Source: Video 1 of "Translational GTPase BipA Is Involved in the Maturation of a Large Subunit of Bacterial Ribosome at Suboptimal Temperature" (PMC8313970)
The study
The authors compare Escherichia coli K12 BW25113 with strains lacking bipA, which encodes a translational GTPase, and with related deletion and plasmid-complemented strains. They examine growth, spreading in soft agar, ribosomes and protein levels, mainly below the optimal growth temperature.

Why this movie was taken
Rings on soft agar can reflect growth as well as swimming, so cells were also viewed directly in liquid by inverted microscopy. This file should be the wild-type reference strain (K12WT). An overnight culture was diluted to OD600 = 0.1, with 100 µL placed per well. The image is a single greyscale panel; no fluorescent marker is described. Frame interval, total duration, scale and temperature during filming are not stated, and no clock or scale bar is visible. The file has 146 frames but only about 21 distinct images, so many consecutive frames are repeats.

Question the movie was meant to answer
Do individual cells of this strain swim in liquid medium or not?

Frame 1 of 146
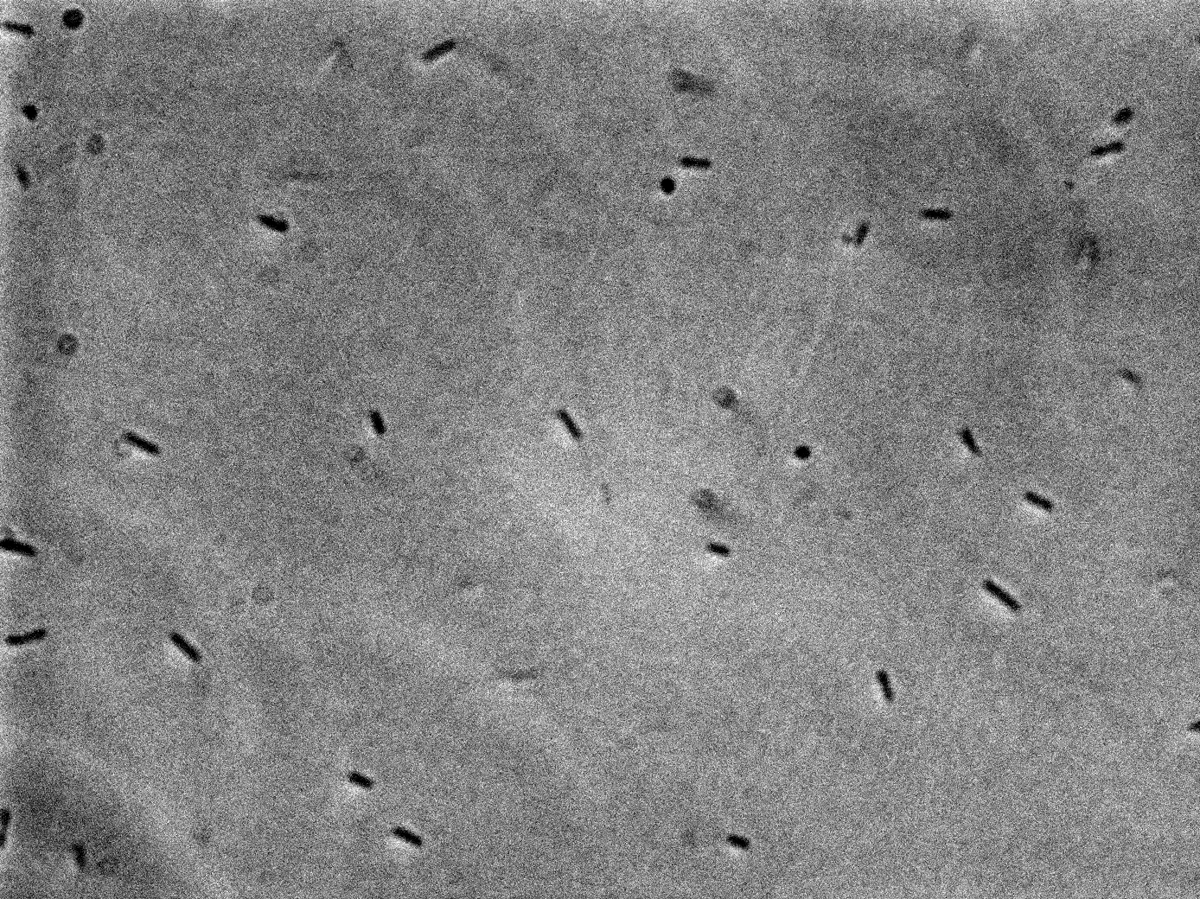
The system is a dilute suspension of *E. coli*, presumably wild-type K12, from an overnight culture: single rods scattered in liquid, seen unlabelled through the light they refract. When an *E. coli* cell swims, proton flow through its membrane motors turns several helical flagella. Counterclockwise rotation bundles them and drives a run; when CheY-P switches motors to clockwise, the bundle loosens and the cell tumbles into a new direction. Building this machinery takes costly protein synthesis under the master regulator FlhDC, so a change in translation such as loss of BipA could affect swimming as well as growth. Watching single cells separates swimming from the growth that also widens rings in soft agar.

Most cells here are short, separate rods, as expected after overnight growth, and the longest may be nearer division. Many are sharply focused in one plane, probably settled near or attached to the well floor. Most compact round bodies are probably rods standing on end, perhaps held by one pole. Some fainter, blurred ones lie at other depths, but several, and one dark disc at the field's corner, sit at the same spots in the sister films and so are marks in the optics, not cells. Cells point in many directions, with no shared alignment to suggest strong flow. Flagella are too thin to see here, and one frame cannot show swimming; later frames must distinguish directed runs from Brownian jiggling, drift or tethered pivoting.

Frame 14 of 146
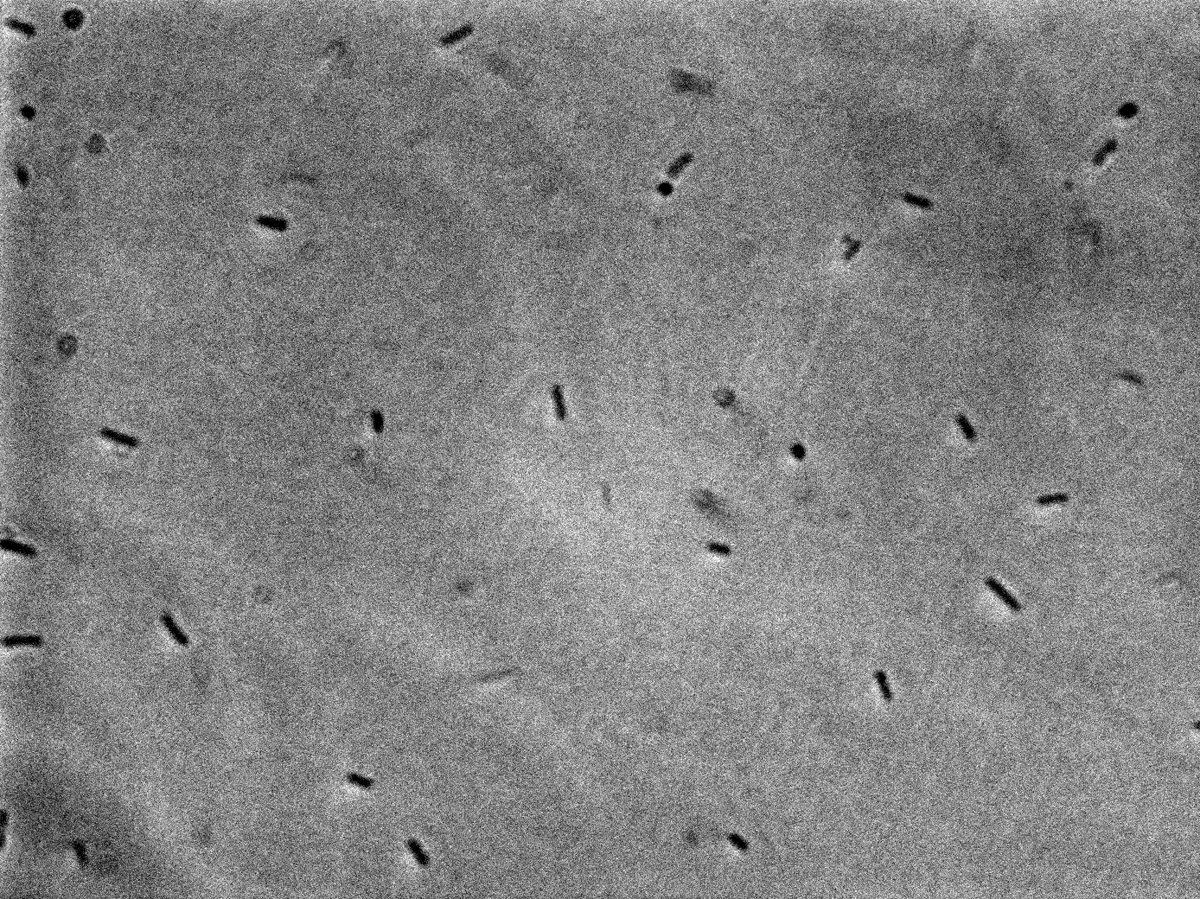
About ten cells are already travelling, so flagellar thrust is the likelier reading from the start. The uppermost rod, the central rod, two rods at far left and the rod nearest the upper-right pair each cover about 0.6 to 0.8 of a body length in two steps of similar size, mostly along their own axes. Others move down-left, down-right or rightward. Each mover keeps roughly the same heading in both steps, whereas Brownian motion, although easier lengthwise, should reverse about half of the second steps. Neighbours heading different ways rule out a common current. Two steps are still few, and without a frame interval or scale they give no speed.

Several in-focus rods hold their position and angle, as if stuck to the floor; they also show that the field itself is not drifting. The rod beside a round cell swings from nearly horizontal to diagonal while shifting left by about half a body length, so it is free as well as turning. Lying in focus therefore does not mean attachment. A blurred rod at another depth also glides left, so movement is not confined to the focal plane. Faster swimmers could cross unseen between images.

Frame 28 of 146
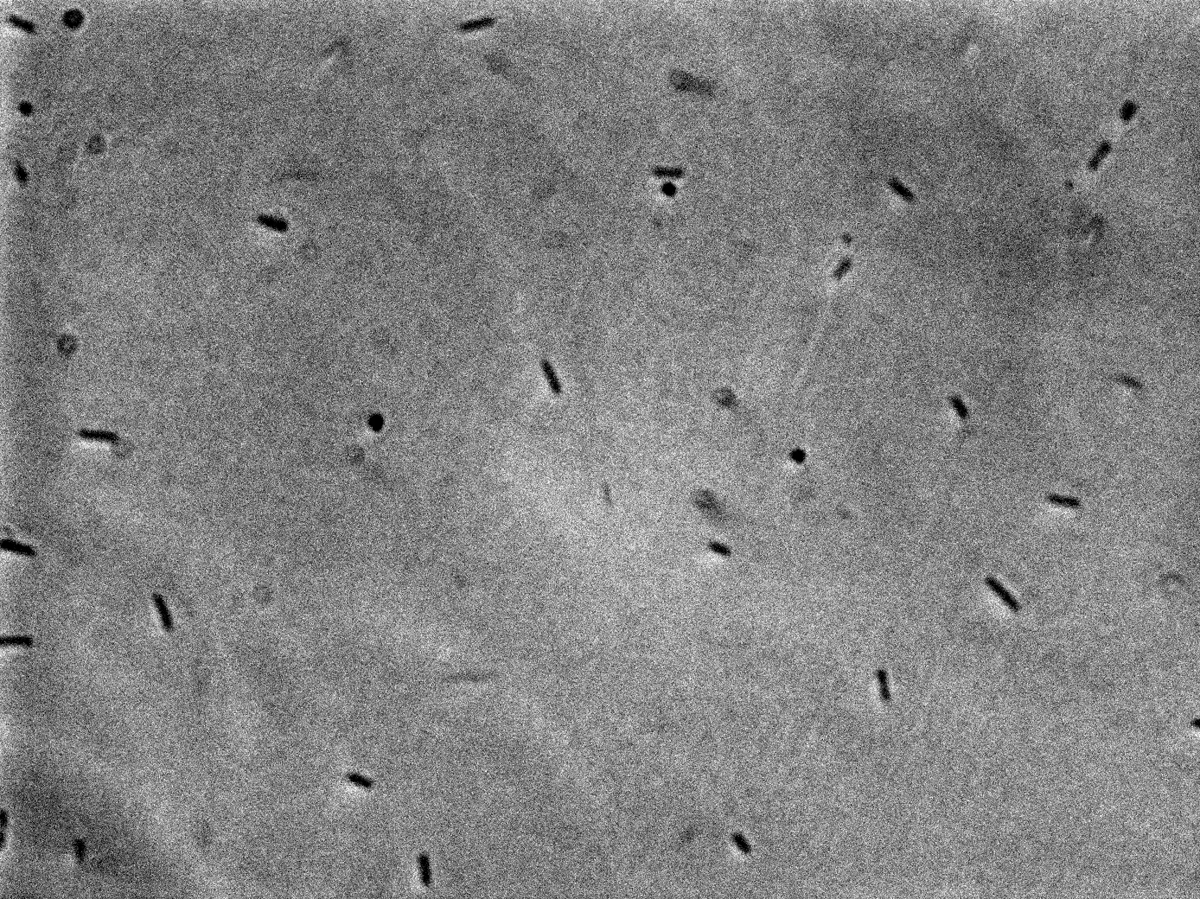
The travelling cells keep going, which makes swimming more likely than thermal jostling. The central, nearly upright rod advances lengthwise in two equal steps, about three-quarters of a body length in total, on the heading it already had. The uppermost rod moves up-right, the far-left rods left and up-left, the short rod down-left, and the rod right of centre upward, each continuing its earlier direction. Four steps without a reversal, in cells on different headings, fit neither Brownian motion nor a single current; flagellar thrust along each cell's own axis explains both. The lack of a time base still prevents any statement about speed.

Other cells mainly reorient. The rod beside the round cell swings back from diagonal to horizontal while it again shifts left by about half a body length, so the swing is laid over slow travel; it could be wobble, thermal rocking or loose contact. A short rod left of centre turns into a compact disc almost in place, supporting the idea that discs are rods seen end-on; it is probably held by one pole. Several neighbours stay fixed, consistent with adhesion. The population is therefore mixed.

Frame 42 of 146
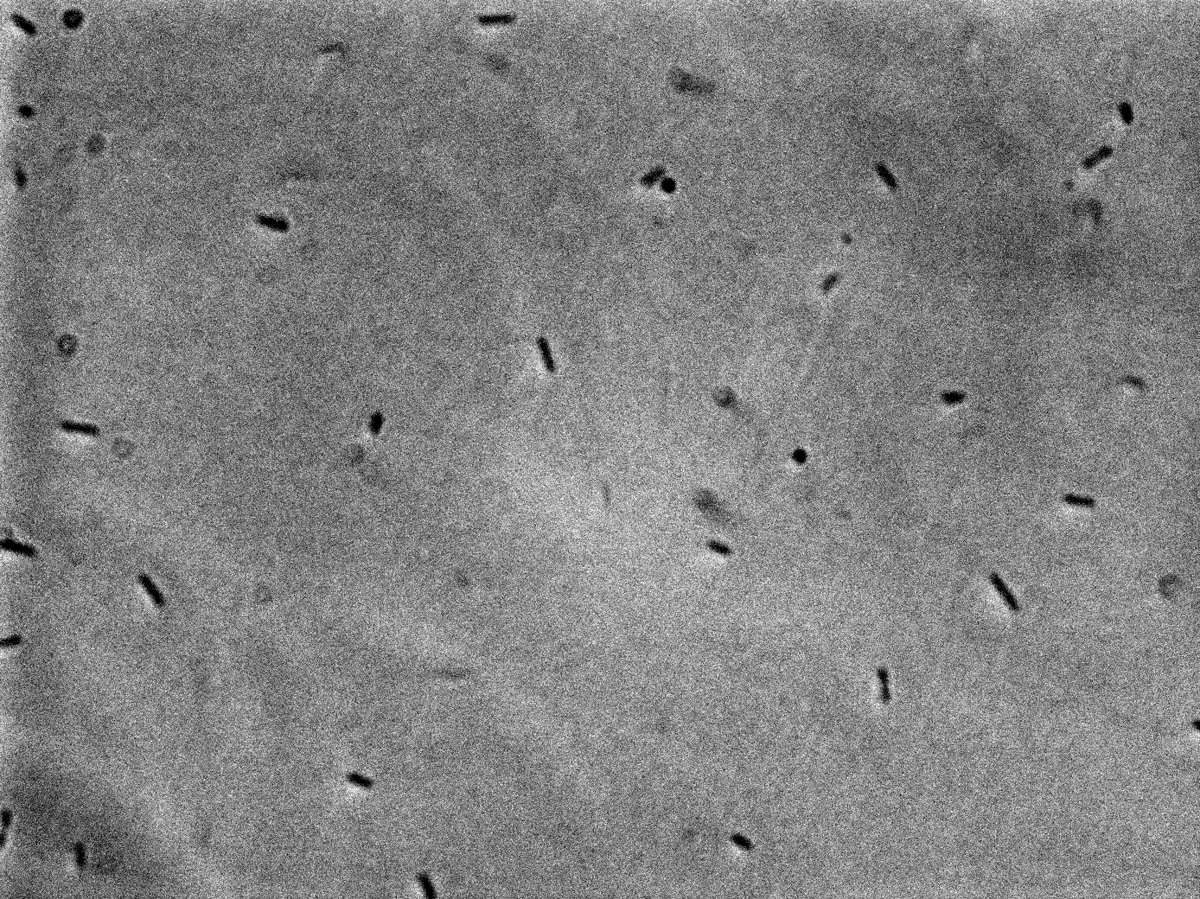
Several cells are propelled rather than merely jostled. The central rod again advances along its length in the direction it has held, barely turning. Other rods make repeated, mostly lengthwise steps up-left, down-left or rightward, totalling about half to nine-tenths of a body length. Brownian motion should often reverse such steps, and a shared current would not send cells on these different headings, so flagellar thrust is well supported.

The rod right of centre behaves differently. It had been moving up along its axis; now it swings through nearly 60° until it lies across its own path, slows to about half a body length over two steps, and begins to foreshorten. A tumble would look like this, because a bundle that comes loose leaves the body to turn with little advance. A blurred body lies just behind it, however, so a brush with another cell at a different depth is also possible.

Attachment still seems to govern other cells. The disc left of centre tips back into a short upright rod at the same spot, strengthening the case for a cell held by one pole; flagellar torque or thermal motion could tilt it. Several neighbours stay fixed. The rod beside the round cell tilts and slides partly away, so any contact between them is loose.

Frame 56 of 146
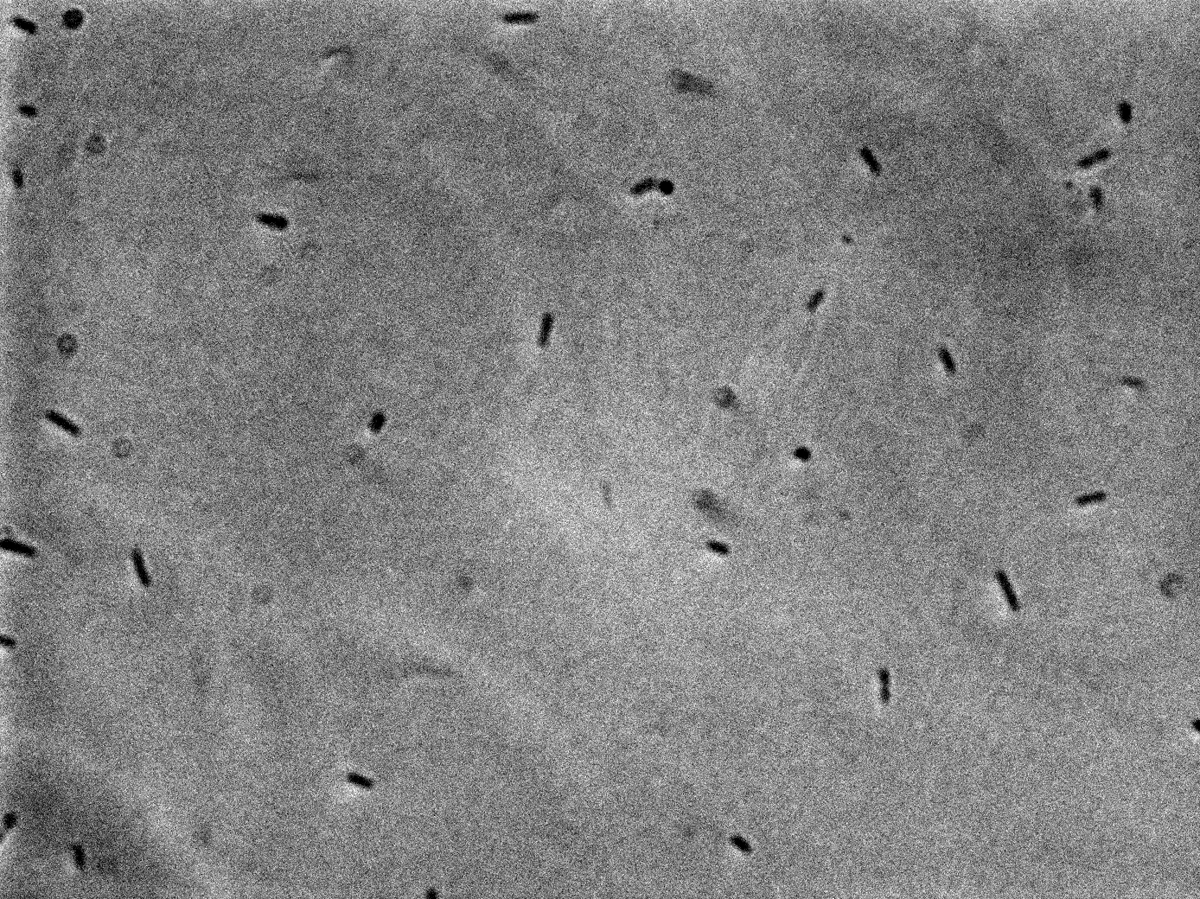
Several cells keep their headings, which strengthens the case for propulsion over thermal jostling. The uppermost rod slides lengthwise to the right in two similar steps, others continue up-left and down-left, and the central rod again moves the way it has been going, covering about three-quarters of a body length while its body goes from leaning one way to leaning the other. Paths are also bending: since frame 1 the uppermost rod's has turned clockwise on screen by about 100°, and those of the central and short down-left rods by roughly 30°. In other work, *E. coli* swimming near a surface curves because body and flagella counter-rotate beside the wall [PMC4438609]. That could apply here; individual bodies still rock either way.

The rod right of centre, which had swung across its path, stands on end and is then aligned with its original upward heading again, about 1.4 body lengths further on, with larger steps than before it turned. A brief loosening and re-forming of the flagellar bundle would explain the pause, the turn and the new run. In other work a tumble lasts about 0.1 s and turns a cell by 60° or so on average [PMC8291660], but small turns occur too; a collision at another depth remains possible.

Several rods remain fixed, and the lone disc only wobbles, as expected if one pole is held.

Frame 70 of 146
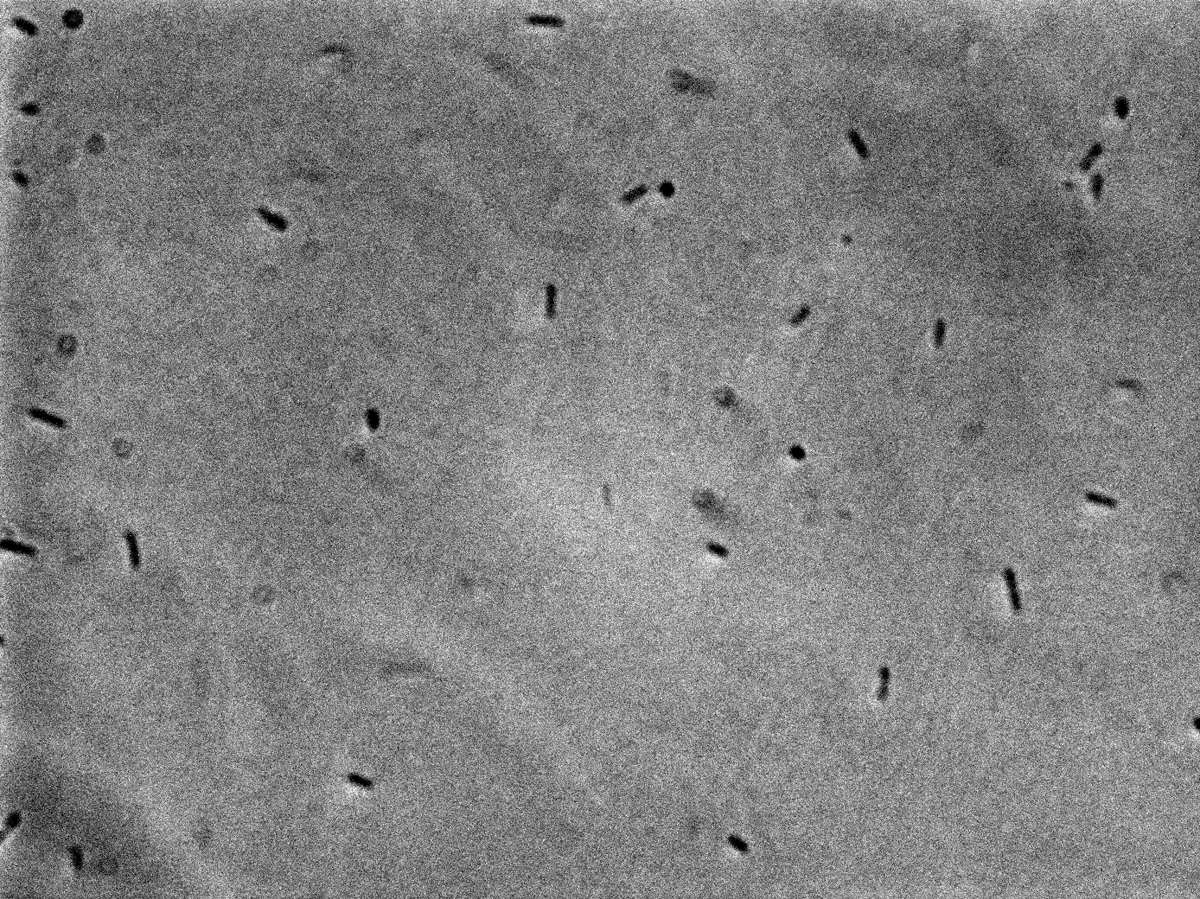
The movers keep going without an obvious tumble or reversal, which favours flagellar propulsion. The central rod covers most of a body length in two nearly equal steps, the uppermost rod continues rightward, and others advance up-left and down-left, mostly lengthwise. The rod right of centre also climbs about a body length while turning upright, so it has settled into a run after its interruption.

Several movers rock while travelling: the central rod tilts left and then comes upright, and the long rod at far left flattens and tilts back, yet both keep advancing on nearly the same heading. Rocking about a steady path is what off-axis thrust from a flagellar bundle would produce; thermal rotation is less apt, because a body turned at random should carry its path with it, but it is not excluded. The rocking does not argue against curving beside a wall, since the paths themselves bend only gradually.

Below the upper-right pair, a rod sharpens as it climbs about half a body length or more, so a swimmer is entering the focal plane from another depth. The slanted rod of that pair mostly swings with little travel, the rod beside the disc swings while shifting left by about half a body length, and several neighbours stay fixed, so motility or freedom from the surface still differs among cells.

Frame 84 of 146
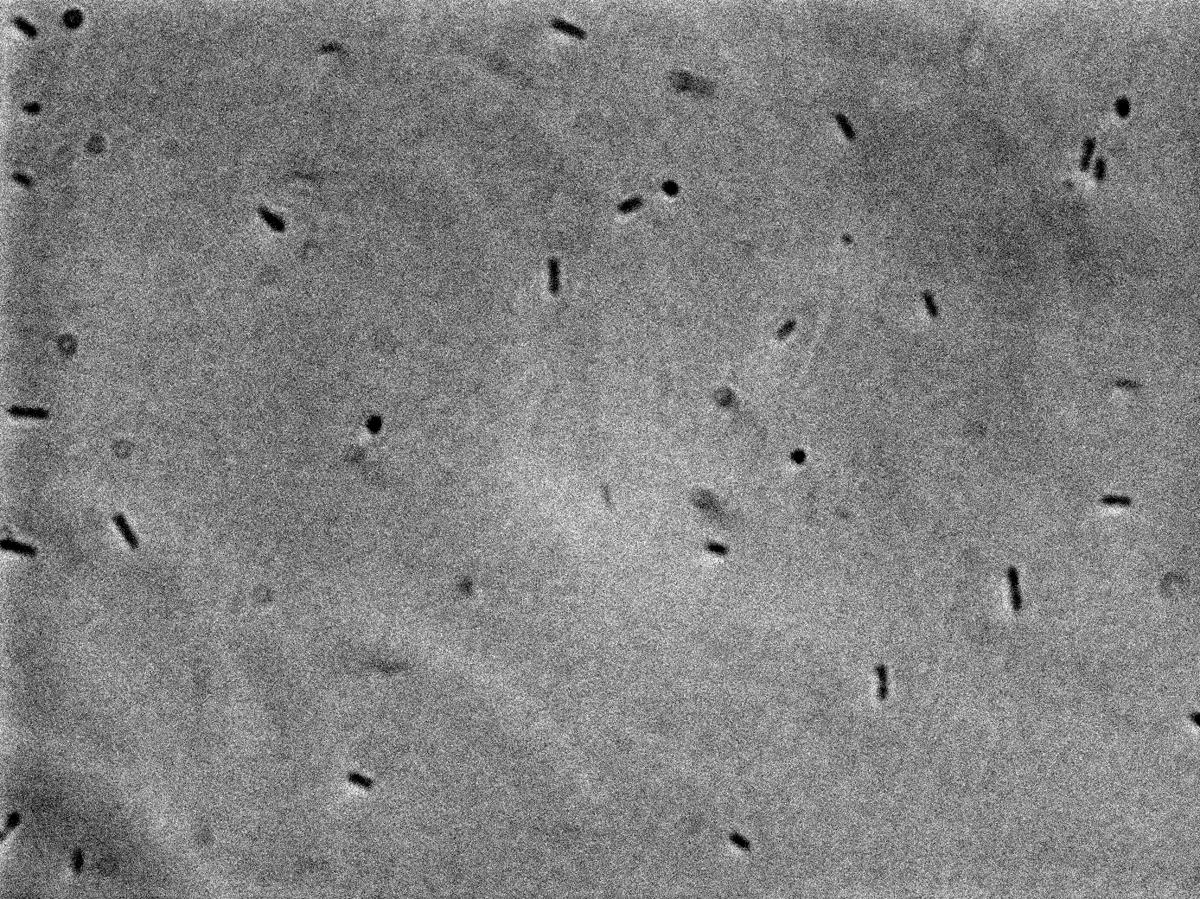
The moving cells now steer as well as advance, as expected if each pushes along its own axis. The uppermost rod tips downward to its right and its path bends the same way, while the rod right of centre leans up-left and covers about a body length in that direction. The central rod makes two nearly equal upward steps, and the short rod to its right continues down-left, still without reversal. Diffusion is also easier lengthwise, but repeated forward steps on different headings favour flagellar thrust.

The far-right rod tilts one way, then the other, while still advancing, which fits either bundle-driven wobble or thermal rocking. In the upper-right pair, the lower rod slides up beside its neighbour, so at least that cell is free; passing alignment need not mean adhesion.

The disc left of centre, upright a moment ago, stands on end again at the same spot, consistent with a held pole. Several other rods stay put; lack of travel cannot distinguish stuck cells from those with idle flagella.

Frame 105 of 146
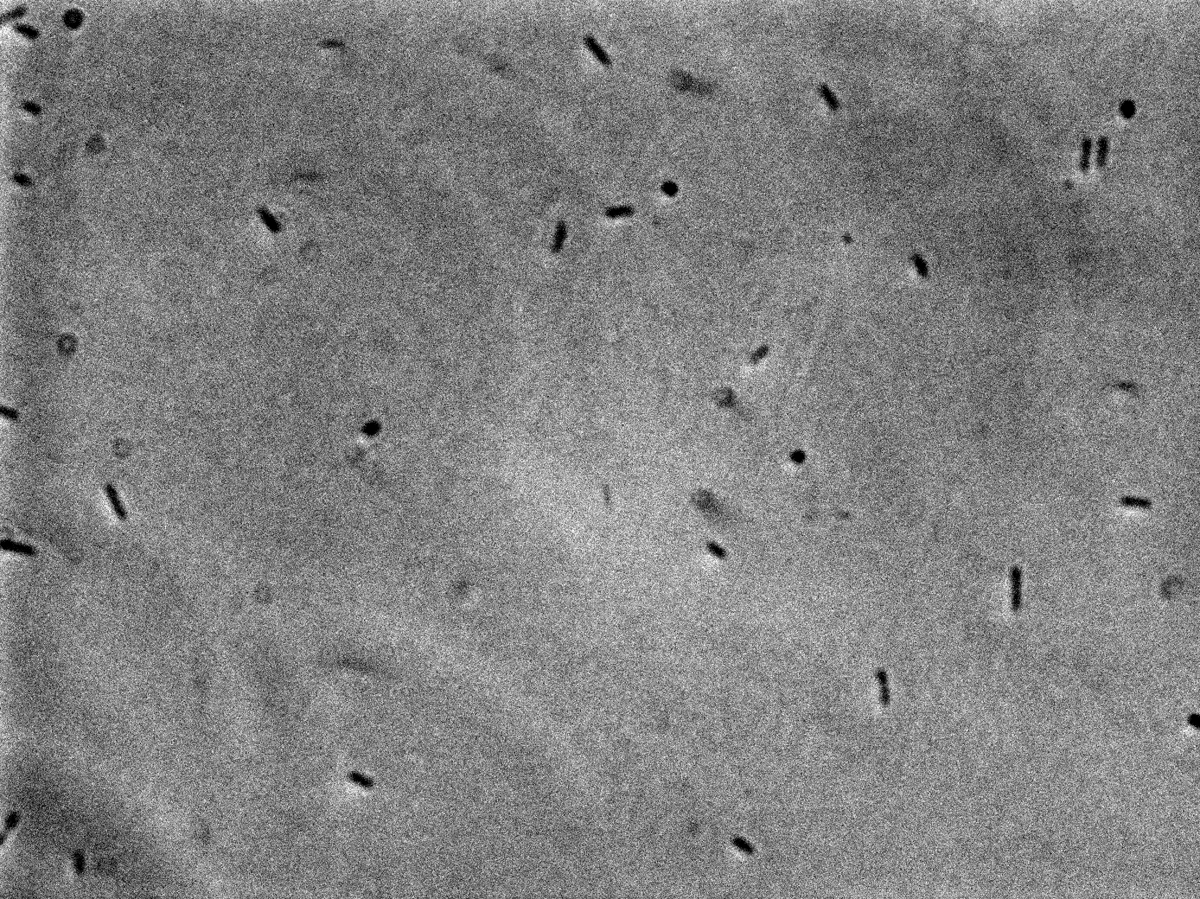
The free cells behave as swimmers: over this interval each keeps its heading and covers nearly equal ground in every step. The central rod climbs about a body length, the uppermost rod keeps bending down-right along its own axis, and the short rod right of centre continues down-left. Displacement therefore grows in proportion to time, whereas diffusive steps would vary and often reverse.

Each mover is steady, but cells differ: steps range from about a fifth of a body length in the far-right and far-left rods to more than half in the short down-left rod and the rod right of centre. Flagellar number, body length and closeness to the floor could all contribute. No mover tumbles here. In other work runs last about a second [PMC8291660] and a nearby solid surface suppresses tumbling [PMC5082759], so either a short sequence or swimming close to the floor could explain the unbroken runs.

The rod beside the disc swings steeply and then back towards horizontal while creeping left, perhaps wobble from an off-axis bundle. The long far-left rod is leaving the field while another comes in at the upper-left corner, as expected of travelling cells. Nearby discs only wobble and several rods stay fixed, so not every cell is travelling.

